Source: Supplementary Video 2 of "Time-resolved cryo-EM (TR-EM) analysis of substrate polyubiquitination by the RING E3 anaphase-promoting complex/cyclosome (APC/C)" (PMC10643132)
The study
The authors use cryo-EM, biochemical assays and single-molecule microscopy on purified proteins to study how the human ubiquitin ligase APC/C, with its coactivator CDH1 and the E2 enzymes UBE2C and UBE2S, builds ubiquitin chains on a substrate.

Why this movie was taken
It is a cell-free TIRF assay. Biotinylated, Alexa488-labelled cyclin B N-terminus (substrate) is fixed to neutravidin-coated glass; its channel is not shown. The greyscale image is the UBE2C channel (561 nm laser): UBE2C labelled with JF549 dye, added in solution with ubiquitination reaction components. Bright spots are UBE2C-JF549 signal at the glass surface. Four side-by-side panels, left to right: no APC/C-CDH1 (control); no UBE2S CTP; 0.25 µM UBE2S CTP; 1.25 µM UBE2S CTP. The CTP is the C-terminal peptide of UBE2S, without its catalytic core. Exposure 200 ms; first 300 of 3,000 frames, printed clock 0.0 to 59.8 s. Scale bar 10 µm.

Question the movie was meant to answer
Does the UBE2S CTP affect UBE2C signal at the substrate-coated surface, and how do the four conditions compare?

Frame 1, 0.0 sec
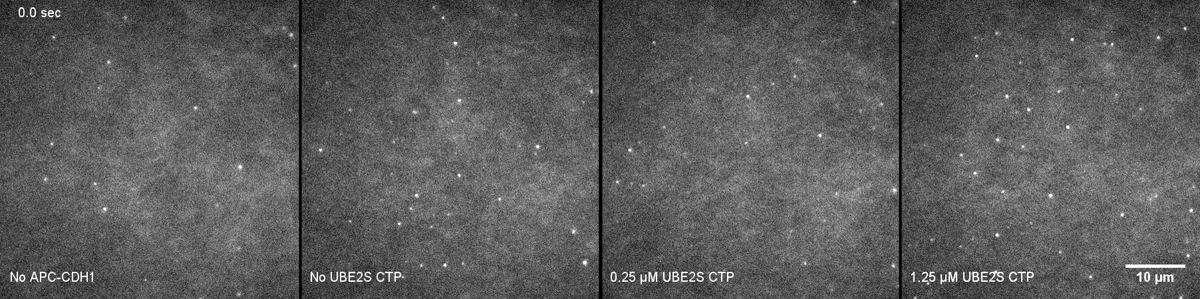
The APC/C is the RING E3 ligase that marks mitotic regulators such as cyclin B for destruction. From other work, CDH1 helps it capture the substrate's degron, and UBE2C docks on the APC2-APC11 catalytic module to transfer the first ubiquitins and short chains. UBE2S then extends the chains, anchored by its C-terminal peptide (CTP) between APC2 and APC4, away from the UBE2C site (PMC5717348). Here the cyclin B N-terminus is tethered to glass, so UBE2C-JF549 should be held there mainly through substrate-bound APC/C-CDH1. Because the added CTP lacks the catalytic core, it tests whether docking alone changes UBE2C recruitment, without UBE2S elongating chains.

At clock zero, UBE2C is already at the surface in all four conditions. Molecules held for much of the 200 ms exposure appear as discrete spots, while freely diffusing ones probably blur into the haze. The control without APC/C-CDH1 still has about 15 spots, which probably reflect UBE2C stuck non-specifically to the surface and set the background. With APC/C-CDH1 there are more: about 28 without CTP, 21 at 0.25 µM and 34 at 1.25 µM. That fits CTP-enhanced UBE2C binding only at the high dose, but one frame cannot separate faster arrival from longer residence, or from field-to-field variation.

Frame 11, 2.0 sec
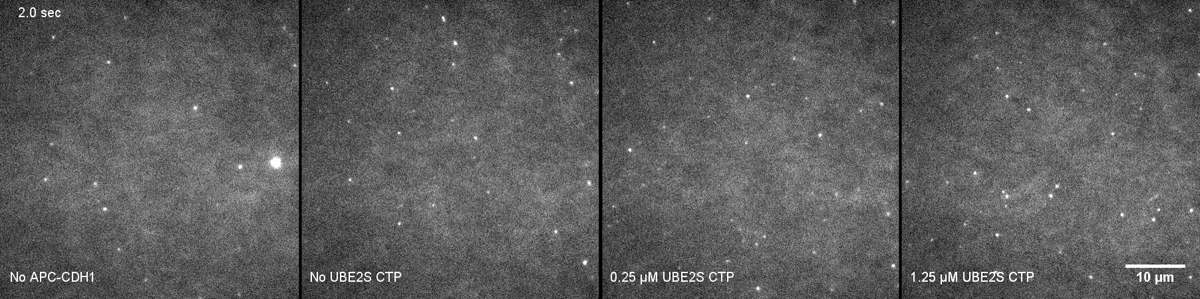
UBE2C occupancy already differs between conditions in how long it lasts. Without CTP, UBE2C turns over almost completely: only about 4 of 28 spots from clock zero are still held two seconds later, while well over a hundred new visits, mostly one or a few 200 ms exposures long, come and go. With CTP, most starting sites stay filled, about 15 of 21 at 0.25 µM and 22 of 34 at 1.25 µM, with roughly 70 new visits each.

Brief docking suits an E2 that, from other work, must leave the RING to be recharged with ubiquitin. The long-held sites with CTP could be UBE2C residing longer or reloading the same APC/C, but the control urges caution: about 14 of its 16 spots also stay put, as expected of non-specific sticking, with only rare new visits. Because those spots survive, bleaching probably does not explain most losses without CTP, assuming matched illumination and single dyes.

The very bright particle newly landed in the control is probably a multi-dye aggregate, not single-molecule docking. Spot numbers fluctuate between exposures, but 1.25 µM CTP has the most UBE2C in nearly all of them.

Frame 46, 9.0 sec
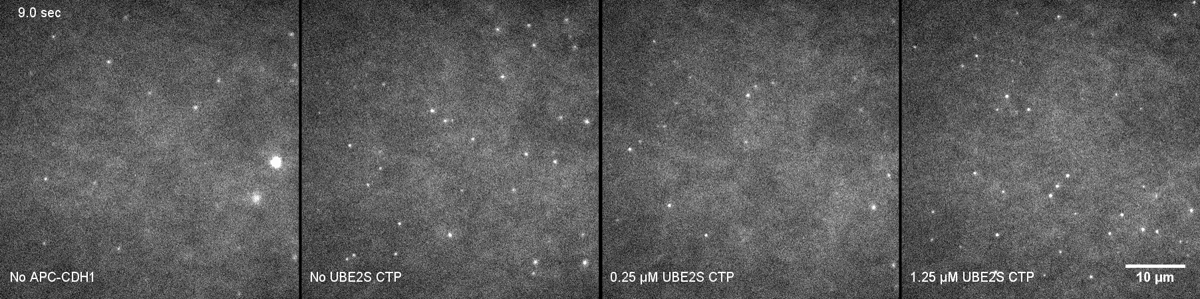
UBE2C keeps cycling on and off wherever APC/C-CDH1 is present, and the longer window now separates brief from longer occupancy. Without CTP, most spots are replaced within about a second, yet four sites stay occupied throughout and others hold for seconds. One fills at 3.8 s, is empty at 8.6 and 8.8 s, and is filled again at 9.0 s with similar brightness; another holds from about 5 to 9 s. The first could be a second UBE2C reloading the same APC/C, which from other work can stay on substrate while E2s exchange, although a blinking dye would look the same. About 12 sites stay filled at 0.25 µM CTP and 19 at 1.25 µM, as expected if CTP favours residence or rebinding, but stuck UBE2C would do this too.

Averaged over the interval, 1.25 µM holds the most UBE2C, about 35 spots against 25 without CTP and 27 at 0.25 µM. Single exposures can mislead: at 9.0 s no-CTP nearly matches 1.25 µM, and 0.25 µM has the fewest of the three.

About a third of the control's spots vanish, so bleaching or desorption acts over several seconds, far slower than the turnover without CTP. A second bright probable aggregate becomes visible there at 9.0 s.

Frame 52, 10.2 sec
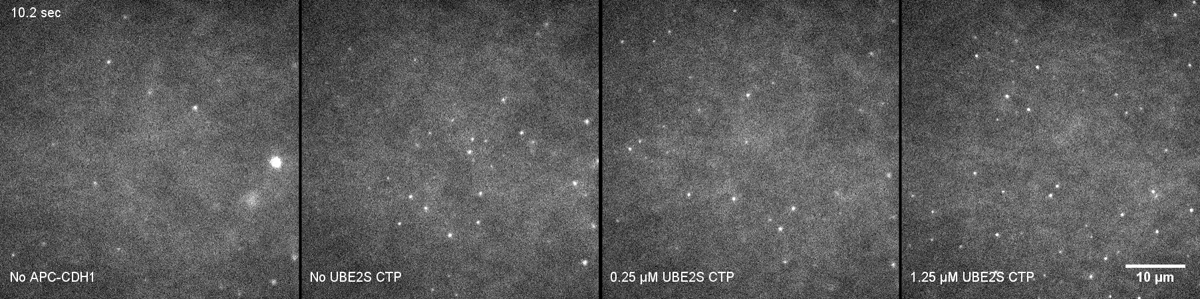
UBE2C without CTP still turns over mostly between 200 ms exposures, with about 6 sites held from 9.0 to 10.2 s, whereas CTP surfaces stand out by how many sites stay occupied: about 16 at 0.25 µM and 26 at 1.25 µM. As a share of the sites filled at 9.0 s, the two CTP doses are similar, so the high dose differs mainly in how many held sites it has. That hints at longer residence or faster reloading of the same APC/C, though about 15 control spots are held as well, so stuck UBE2C must contribute. The no-CTP surface thins by 9.6 s then refills, largely at new sites, while the 0.25 µM surface gains fresh arrivals; 1.25 µM stays the most populated in every exposure.

In the control, one bright probable aggregate stays fixed, but the second brightens, nearly vanishes at 9.4 s, returns and fades again while wandering by a micrometre or two. It is probably not attached but moving in and out of the shallow evanescent field. Its dimmer neighbours include steady and flickering spots, so blinking or brief sticking also occurs without APC/C.

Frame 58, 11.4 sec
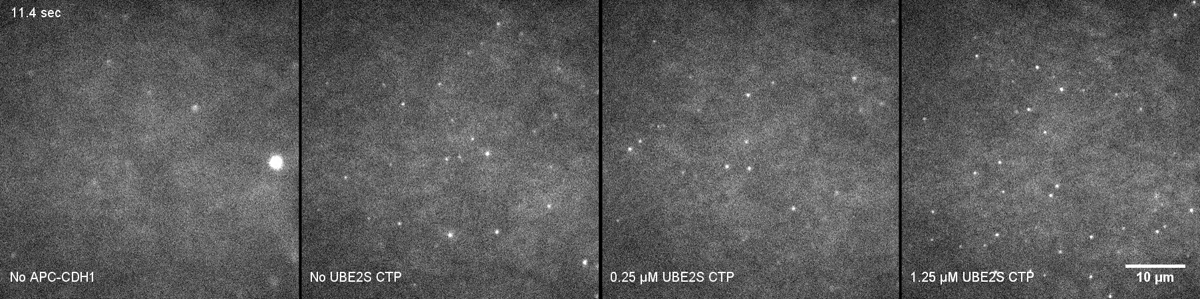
With APC/C-CDH1 present, UBE2C shows a spread of stay lengths rather than one fixed dwell. On the no-CTP surface, many molecules appear in one exposure only, several sites hold for two to four exposures before emptying abruptly, and at least two stay occupied from 10.2 to 11.4 s. Such a spread is expected if UBE2C dissociates at random, with rebinding or sticking probably adding to the longest stays.

At 0.25 µM CTP, UBE2C briefly fills several neighbouring sites, most of which empty by 11.4 s. Each stays put while occupied, so these look like independent visits, not one gliding molecule. The 1.25 µM surface still has the most sites occupied at both ends of the interval, consistent with CTP prolonging residence or rebinding, though it also loses and gains UBE2C.

In the control, the wandering aggregate has disappeared. Remaining spots fade and soften together, suggesting focus drift, so their dimming should not be read as UBE2C release and the control may now be undercounted.

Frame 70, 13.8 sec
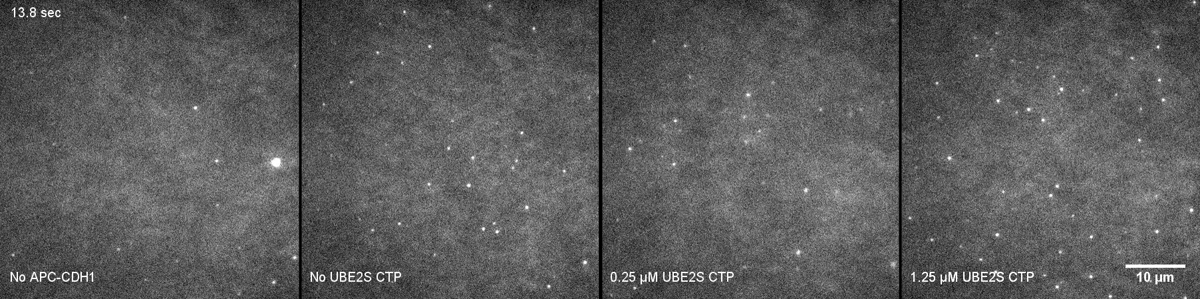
UBE2C continues to exchange at all three APC/C-CDH1 surfaces, and at 0.25 µM CTP its longer stays become easier to follow. One site there holds signal at every sampled time from 11.4 to 13.4 s, then empties by 13.8 s, as expected when a single UBE2C leaves, although bleaching would look the same. Another stays occupied throughout, while two nearby sites empty within about a second. A few sites brighten and dim in place instead, perhaps through UBE2C reloading or dye fluctuations.

Held sites rise with CTP: about 4 stay filled over these 2.4 s without CTP, 14 at 0.25 µM and 23 at 1.25 µM. New visits run the other way, about 145 without CTP and half that with either dose. A population that gains fewer visits yet holds more UBE2C points to longer stays or very fast reloading of the same site, not more frequent arrival, although stuck UBE2C could inflate the held sites.

In the control, spots sharpen again, supporting focus drift rather than UBE2C release. With focus better, the control has about 14 spots and few arrivals, so most brief docking elsewhere depends on APC/C-CDH1.

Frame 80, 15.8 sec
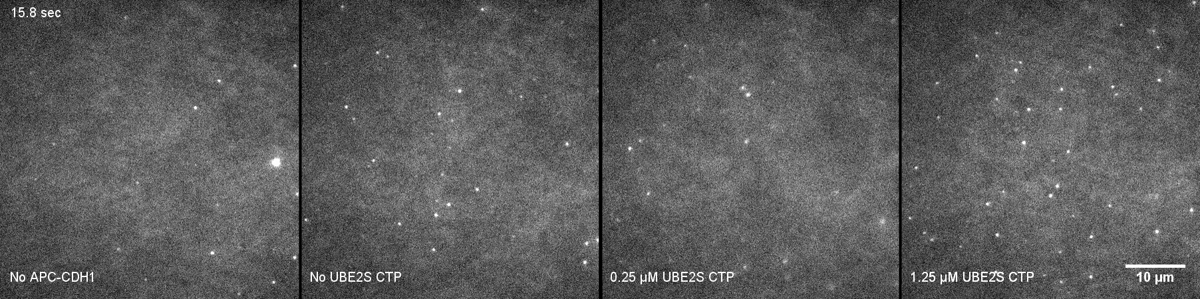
UBE2C shows fast exchange and longer occupancy side by side at 0.25 µM CTP. One site stays occupied in every exposure sampled from 13.8 to 15.8 s, and a second does so after starting faint. A third holds until 14.4 s and is empty by 14.8 s, while several visitors appear at scattered sites in only one sampled exposure. A new spot about 1.5 µm from the longest-held site at 15.8 s is probably another UBE2C on a separate complex. A faint neighbour fluctuates in place, perhaps through repeated rebinding or partial dye signal.

The no-CTP surface replaces most of its spots and keeps about 4 sites filled throughout, against about 12 at 0.25 µM and 28 at 1.25 µM. That again favours longer residence or faster reloading with high CTP, without telling them apart.

The control warrants caution: about 13 spots stay there for the whole two seconds, as many as at 0.25 µM, and two spots newly appear and persist, so arriving UBE2C can stick without APC/C-CDH1. Long occupancy alone therefore does not prove specific docking, and at 0.25 µM much of it could be sticking.

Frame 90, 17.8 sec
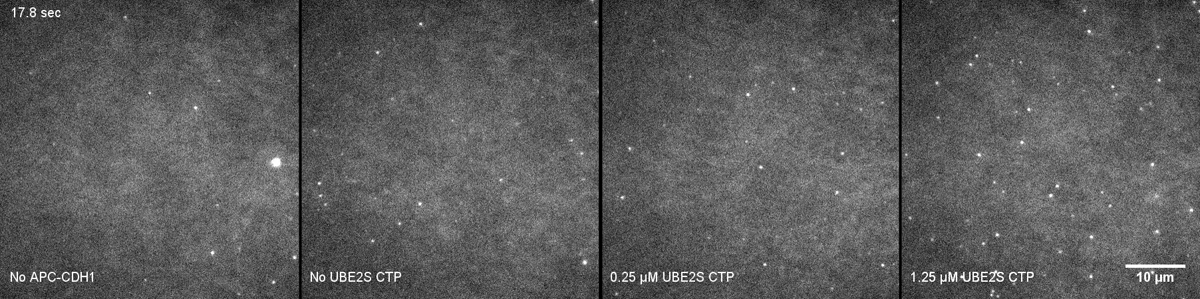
UBE2C occupancy at 0.25 µM CTP builds here from both held and newly filled sites. The longest-held site from the last interval stays occupied to 17.8 s, while its neighbour about 1.5 µm away has emptied by 16.2 s. This supports two independent complexes. Another site fills by 16.4 s and two more by 17.2 s. One of the last pair is replaced by 17.8 s by signal about 0.8 µm away while nearby spots stay fixed, probably a second UBE2C binding close by. A site that seems to brighten may only be coming into focus, since its neighbours sharpen too.

The no-CTP surface again replaces most of its UBE2C, keeping about 4 sites filled throughout, against about 10 at 0.25 µM and 32 at 1.25 µM. Only 1.25 µM clearly exceeds the roughly 12 spots held in the control, so the case for longer residence or faster reloading is strongest at high CTP.

In the control, two spots appear by 16.2 s: one vanishes by 17.8 s and one remains, so sticking without APC/C-CDH1 can itself last about a second or more.

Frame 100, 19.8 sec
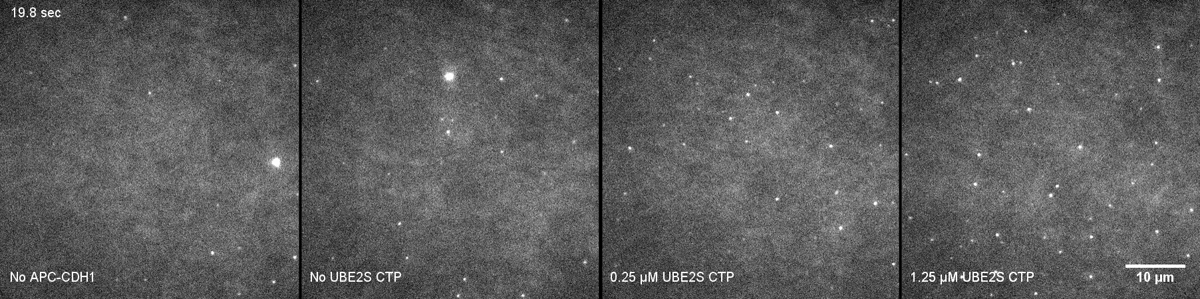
Without CTP, UBE2C occupancy surges and collapses within about a second: spots rise from about 17 at 17.8 s to 36 at 18.4 s and fall to about 19 by 19.0 s. Several of these UBE2C molecules stay in place from 18.2 to 18.8 s and then disappear, and another site holds from 18.8 to 19.2 s, so docking for a few hundred milliseconds occurs even without the peptide. Chance clustering of independent arrivals probably suffices, because the counts scatter about as widely as random visits should. The control, with its few spots, shows no comparable burst. The very bright particle that appears without CTP at 19.8 s, absent just before, is probably an aggregate and not E2 docking.

About 15 sites stay filled throughout at 0.25 µM CTP and 33 at 1.25 µM, against 3 without CTP. The no-CTP surface briefly matches 1.25 µM in number but not in persistence, which again points to longer residence or reloading at high CTP. The control's roughly 13 held spots mean stuck UBE2C is not excluded, least of all at 0.25 µM.

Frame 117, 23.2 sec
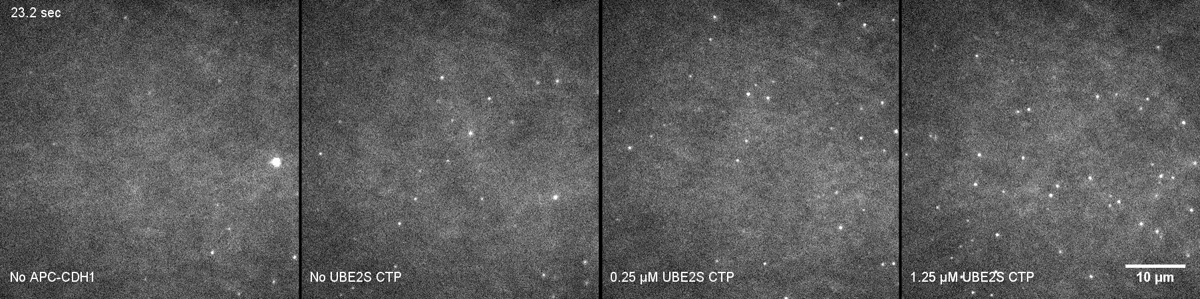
UBE2C without CTP again visits many sites only briefly: occupancy rises around 21.0 to 21.6 s, then thins, with most bright spots seen in a single sampled exposure. Three sites are exceptions, one faint and two brighter, each filled from 19.8 to 23.2 s. Their steady signal suggests stuck particles, or unresolved rapid reloading, as much as stable docking. The very bright particle wanders by a micrometre or two, brightens, blurs and disappears by 22.0 s, supporting an aggregate moving through the evanescent field. A bright spot then holds from about 22.0 s roughly a micrometre from where it first appeared, so it may be material left behind and not docked UBE2C.

About 15 sites stay occupied at 0.25 µM CTP and 25 at 1.25 µM, while additional ones fill, so both number and persistence are highest at 1.25 µM, consistent with CTP prolonging residence or rebinding.

In the control, one spot lasts from 21.0 to 21.6 s and is gone by 22.0 s, but most of its roughly 12 spots simply stay. Without APC/C-CDH1, UBE2C mostly sticks and rarely visits.

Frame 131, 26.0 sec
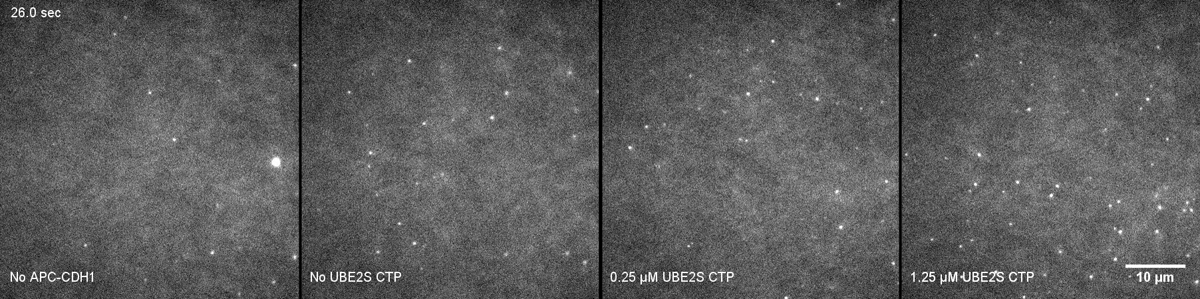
UBE2C without CTP exchanges almost completely within 0.4 s here. Nearly all the visitors present at 23.2 s are gone by 23.6 s, leaving mainly the three long-held sites. In the most changed region one visitor appears to remain, with a second UBE2C signal about 0.6 µm away, probably docked to a neighbouring complex, and both are gone by 24.2 s. Elsewhere two sites empty and are filled again within about a second, as expected if the complex outlasts its UBE2C, though blinking could mimic this. Two further sites are occupied at both 25.6 and 26.0 s.

Across the interval only about 3 sites stay filled without CTP, against 15 at 0.25 µM and 30 at 1.25 µM, again consistent with longer residence or reloading.

The control holds about 11 of its spots throughout and gains one by about 24 s that stays to 26.0 s. UBE2C can thus stick for two seconds or more without APC/C-CDH1, so the CTP effect rests on comparing whole populations, not on individual long stays.

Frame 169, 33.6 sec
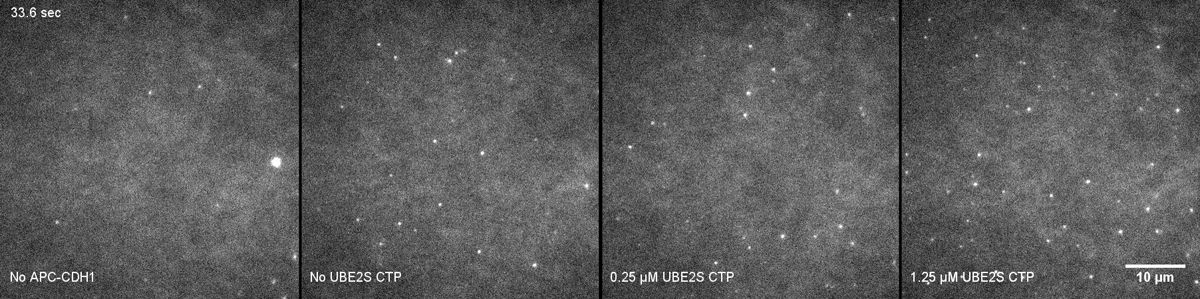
At 0.25 µM CTP, the UBE2C population splits clearly into brief visitors and long-occupied sites, about ten of which stay filled from 26.0 to 33.6 s, most of them faint. Almost every other visitor appears at only one sampled time, and samples are just over a second apart, so most of those stays are short. The steady sites could be stuck UBE2C or complexes reloaded between samples; one dims and partly recovers in place, which could be focus or dye fluctuation as easily as exchange.

Without CTP, UBE2C occupancy falls to about 13 spots around 28.4 and again at 29.8 s and then recovers, mostly at new positions; only two sites stay filled. A very bright particle flashes there at 26.4 to 26.8 s, and from 29.0 s a steady spot sits within about a micrometre of it, so that one may be stuck material. At 1.25 µM, about 25 sites stay occupied, again the most persistent surface.

In the control, about seven spots span the interval, others disappear, and new ones stay from about 30 to 32 s. Multi-second sticking is therefore the usual behaviour without APC/C-CDH1, and only 1.25 µM clearly exceeds it.

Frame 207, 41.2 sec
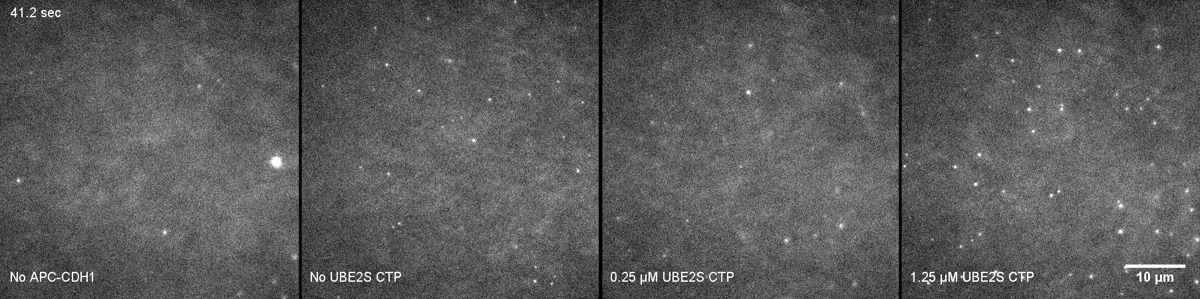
UBE2C without CTP appears to return to sites it had left. Most spots there change between samples about 1.2 s apart, but one site is occupied at 33.6 s, briefly at 35.2 s, and again at 40.0 s, and another is occupied at 34.8 and 38.6 s with no signal at the two sampled times between. Successive UBE2C molecules could be visiting one APC/C-CDH1 retained on its substrate, although dye blinking or a chance overlap would look similar for a single site. So turnover at "new" sites, as I described it, partly includes unoccupied complexes that refill.

At 0.25 µM CTP, about 13 sites stay occupied while the rest thin out by 41.2 s. At 1.25 µM, about 26 sites persist as others fill, with a peak of nearly 60 spots at 39.0 s, so UBE2C is clearly most abundant there, consistent with longer stays or faster reloading.

The control gains two bright spots, at 35.0 and 38.0 s, that are still there at 41.2 s, so long occupancy remains ambiguous. A very bright particle also passes through near 38 s and is gone again, while the fixed one is probably a stuck aggregate.

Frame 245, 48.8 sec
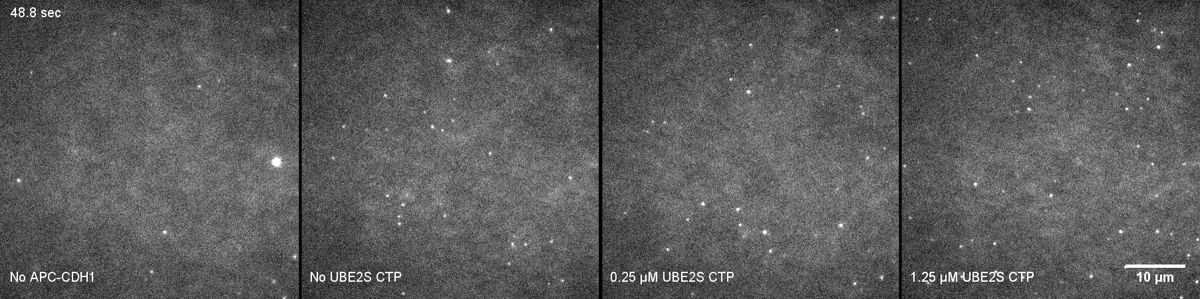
UBE2C without CTP exchanges at most sites, but a few clearly stay occupied or refill. In the most changed region nearly every visitor appears at one sampled time only. One faint site, however, holds signal with brief dips from 41.2 to 48.8 s, a brighter one holds from 42.8 s, and two more elsewhere are filled throughout. Reloading of one retained APC/C would explain these, but so would stuck UBE2C.

At 0.25 µM CTP, about ten sites persist, and several neighbouring sites are newly filled at 48.8 s, so the earlier thinning was a fluctuation. At 1.25 µM, about 22 sites persist, but four long-held ones empty within the same exposure or two around 43.5 s while their neighbours stay. Such coincidence suggests a common disturbance more than four independent releases. One refills at the same place about a second later, as a retained APC/C reloading would. The lead in number narrows at 48.8 s, about 38 spots against 28 and 30, while persistence remains greatest.

The control keeps about ten spots, several faint, plus its fixed aggregate, and a bright spot there at 45.0 s is gone by 46.2 s. Sparse sticking remains its main signal.

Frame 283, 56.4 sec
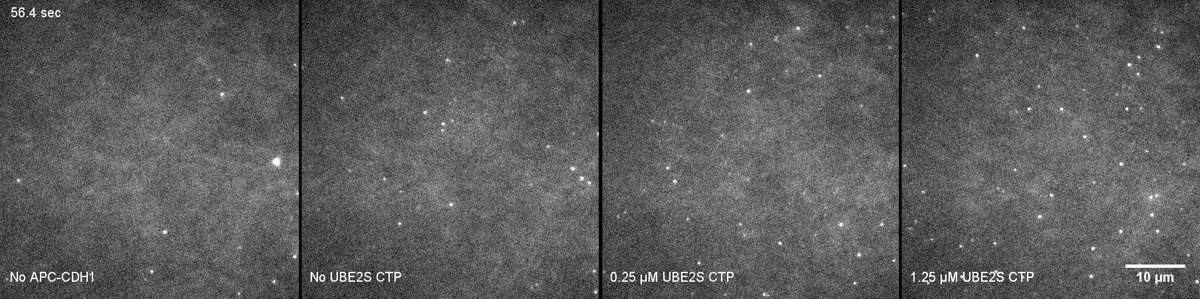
UBE2C without CTP shows two kinds of occupancy: a few enduring sites, some of them dim, and many short visits. About four sites hold signal from 48.8 to 56.4 s, and in the most changed region others within about 6 µm recur through most sampled times, flickering near the noise. Stuck dye or unresolved reloading could explain these. Most brighter visitors change between samples, though one site is filled at both 52.6 and 53.8 s. Three neighbouring sites fill by 56.4 s, probably chance arrivals at separate complexes.

At 0.25 µM CTP, about 15 sites remain occupied throughout, while a bright one, held through 55 s, has emptied. At 1.25 µM, about 25 persist despite exchange, so longer residence or reloading remains the best reading.

In the control, one spot appears at 50.0 s, keeps constant brightness to 56.2 s and then disappears within one exposure, as expected when a single stuck dye bleaches or leaves; multi-second sticking needs no APC/C-CDH1. The fixed aggregate is dimmer than at 41 s, but its brightness has already fallen and recovered once, so focus probably contributes and the dimming is weak evidence for bleaching.

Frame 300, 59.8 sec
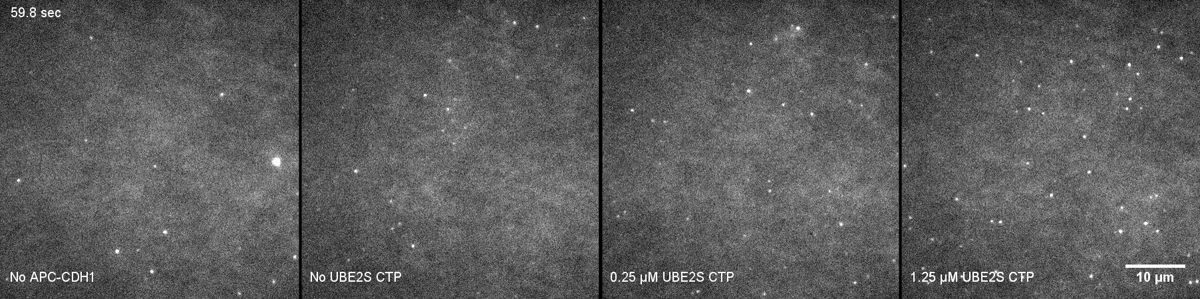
UBE2C at 0.25 µM CTP again shows short and long occupancy side by side. In the most changed region, one site stays occupied at every sampled time from 56.4 to 59.8 s. A faint site brightens by 57.0 s, holds to 58.0 s and is empty by 58.6 s. Another is filled only at 57.6 and 58.0 s, whereas two that fill by 58.0 s remain to the end. A new spot about 1.5 µm from one of these is probably UBE2C on a separate complex.

About 7 sites stay filled without CTP, 17 at 0.25 µM and 27 at 1.25 µM. The control keeps about ten spots and its aggregate and gains a bright spot at 59.8 s, so sticking remains the background.

Over the minute, brief UBE2C docking depends on APC/C-CDH1, and 1.25 µM CTP holds the most UBE2C in nearly every exposure, averaging about 41 spots against 22 without CTP, 25 at 0.25 µM and 12 in the control. New visits do not increase with CTP, but they last longer: away from long-held sites, about 2% reach 1.2 s without CTP, 5% at 0.25 µM and 8% at 1.25 µM. That suggests CTP docking slows UBE2C release or speeds its rebinding without UBE2S catalysis, pending replicate fields.

